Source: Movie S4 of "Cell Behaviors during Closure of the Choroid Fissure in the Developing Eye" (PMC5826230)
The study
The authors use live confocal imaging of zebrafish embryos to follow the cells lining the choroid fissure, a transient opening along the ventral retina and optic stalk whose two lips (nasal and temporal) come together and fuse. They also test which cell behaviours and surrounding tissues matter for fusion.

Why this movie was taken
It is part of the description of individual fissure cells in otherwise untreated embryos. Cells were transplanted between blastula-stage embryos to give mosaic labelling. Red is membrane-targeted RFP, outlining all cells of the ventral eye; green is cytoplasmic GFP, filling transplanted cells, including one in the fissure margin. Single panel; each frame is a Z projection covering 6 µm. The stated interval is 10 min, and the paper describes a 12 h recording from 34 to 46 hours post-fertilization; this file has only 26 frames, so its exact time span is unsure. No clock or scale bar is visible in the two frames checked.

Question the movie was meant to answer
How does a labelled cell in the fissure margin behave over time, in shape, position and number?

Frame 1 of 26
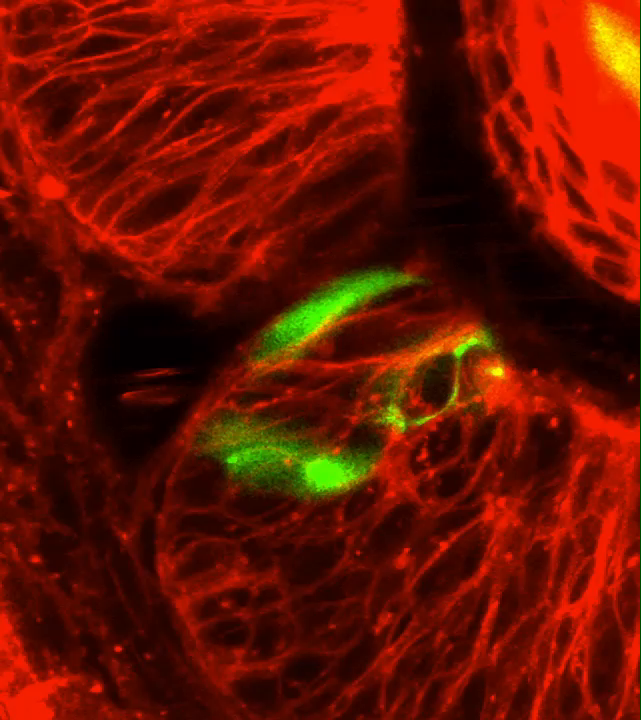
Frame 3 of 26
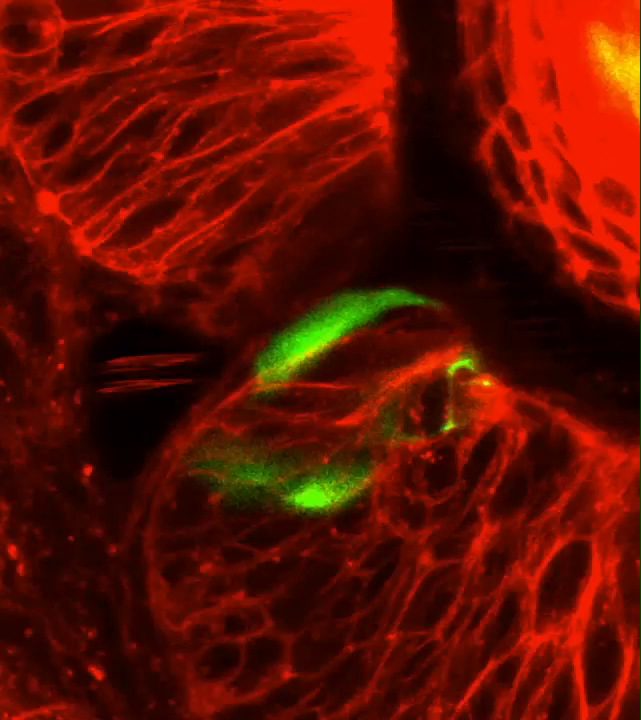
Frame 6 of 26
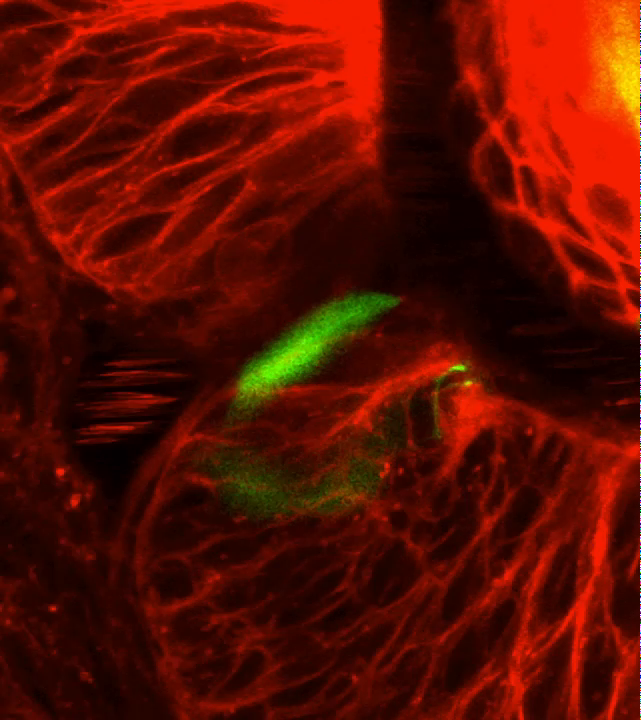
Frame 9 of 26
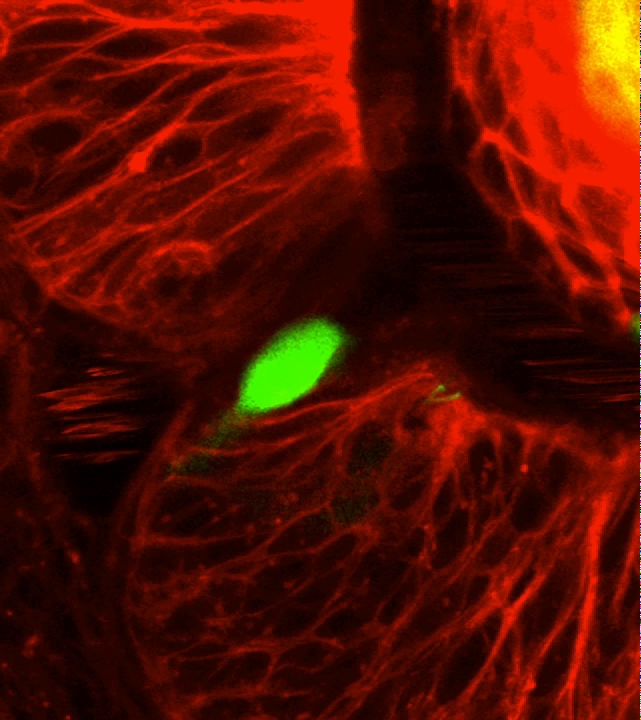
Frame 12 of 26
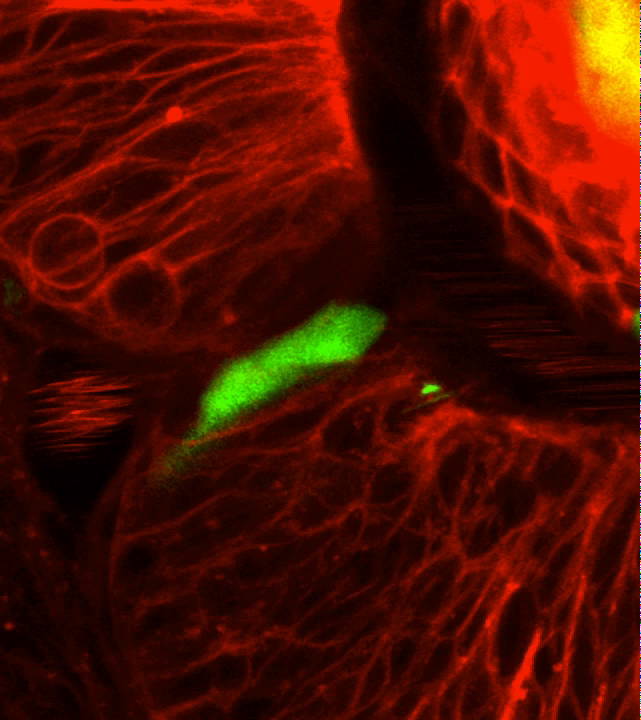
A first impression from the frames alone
The labelled tip reverses its bend, from hugging its own lip to pointing at the opposite lip. Seen: in frames 1-4 the lens-side end curves around its own lip. It straightens by frames 5-8 and is lost during rounding. After re-extension (frames 13-25) the tip turns the other way, forms a sharp corner toward the opposite lip (frames 17-20 and 22-24), and ends beside that lip's basal edge, with open vitreous space between it and its own lip's basal rim. Inference: the basal attachment may be released around division and rebuilt on, or shared with, the opposite lip, so rounding would offer a chance to change basal neighbours. Passive bending as the opposite lip descends, or a tilt of the slice, could look the same.

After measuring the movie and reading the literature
Eye-seam cell end turns toward the opposite lip
As the gap under a zebrafish eye closes, the lens-side end of one labelled edge cell curves over its own side at first and, after the cell has divided, points to the opposite side; neighbouring tissue turns as well, and nothing shows that division causes the change.

What cannot be tested here comes first. Nothing in the movie marks the basal lamina, adhesion or polarity, and the projection covers only 6 um. The idea that a basal attachment is released at division and rebuilt on the other lip is therefore untested, and the available measurements do not favour it. The paper describes these cells as having their basal surface facing the fissure, so the lens-side tip is not shown to be a basal endfoot.

What is seen, in one cell: the fissure-margin cell's lens-side end curves over its own lip in frames 1-8 (0 of 96 fits give the opposite sign), is roughly straight in frames 13-15, and points toward the opposite lip in frames 16-25 (113 of 120 fits). By frame 16 the green shape is two daughters with a constriction between them, so a single cell is being compared with a pair, and the late tip belongs to the lens-side daughter.

Three further measurements limit the meaning. First, unlabelled tissue beside the fissure turns by about 24 degrees in the same direction up to frames 13-15, matching the tip over that period; the tip then turns 15-20 degrees more while this tissue stays level, although late readings are noisy. Second, the gap between the tip and its own lip, which an uncorrected box placed by frame 15, appears only in frames 21-25 and incompletely once drift is removed. Third, the cell thickens over frames 1-8, so its early straightening may be part of entering mitosis, and cannot by itself prove independence from division.

Movie S3 offers one comparison cell. It ends stretched toward the opposite lip, and I saw no rounding of it in 31 sampled frames, whereas the same sampling caught a neighbour dividing. It repeats the end state but not the initial curl, and cells overlap there.

I therefore favour a turn that belongs to closure itself, with division coinciding; active turning and passive bending are about equally likely. The source prints this cell in Figure 1I only to show division, describes the Movie S3 cell as polarizing toward the temporal lip, and reports that blocking division does not stop fusion. Later work describes pioneer cells making first contact and turning about 90 degrees. What is left as new is one measured bend reversal in one dividing cell. Full-depth stacks with a laminin reporter, in dividing and non-dividing margin cells, would decide it.

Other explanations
1. Passive bending by the closing lips (about 40%, part of the best reading above). For: neighbour rotation explains the change up to frames 13-15. Against: tissue stays flat afterwards while the tip turns further; late tissue readings are noisy.
2. Release at division and re-anchoring on the other lip (about 8%). For: positive bend only after division, in the lens-side daughter; pre-mitotic straightening may be mitotic entry. Against: straight or still slightly own-lip-bent in frames 10-15; own-lip tissue still beside the tip to frame 15 after drift correction; Movie S3 cell with no evident division. n = 1, no basal marker.
3. Slice or depth change as the main cause (about 7%). For: 6 um projection, up to about 50 px apparent own-lip drift, deep green cells fade. Against: labelled cell stays bright and the direction changes progressively. Likely contributes.

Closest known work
PMC5826230 (source, opened): nearest. Same cell in Fig 1I, and 1 other fissure cell described as polarizing toward the opposite lip. Left as new: only the measured change of bend from own lip to opposite lip in 1 dividing cell.
PMC7215994 (Eckert 2020, opened in part): flat pioneer cells extend, make first contact, probably by basolateral domains, and turn about 90 deg into the neural retina. Same place and kind of reorientation; no single-cell tip angle or division around the turn in the parts read.
PMC7829581 (review, passages opened): summarises polarization, protrusions and the 90 deg reorientation, and leaves open whether protrusions mediate contact.
PMC2791883 (search result only, not opened): divisions giving mirror-image daughters in the zebrafish neural rod; a lead only.

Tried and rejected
Fixed-box gap measurement: rejected as confounded by drift; the corrected version moves the gap to frames 21-25. First tissue windows: replaced by masked, drift-corrected ones with a rotation control. Segmentation choice as the cause of the sign change: rejected (0/96 against 113/120 positive). Translation drift alone: cannot change a bend sign. Spliced frames: no clear break, but no known splice was available as a positive control. Upper-lip rim tracking too noisy. Movie S3 axis angle uninformative; cluster aspect ratio (1.2-1.7 to frame 155, 2.0-3.6 from 165) and reach (48 to about 100 px) show the stretch instead, for the cluster and not one cell. Movies S1, S2, S5 viewed, cannot resolve a margin cell's tip.

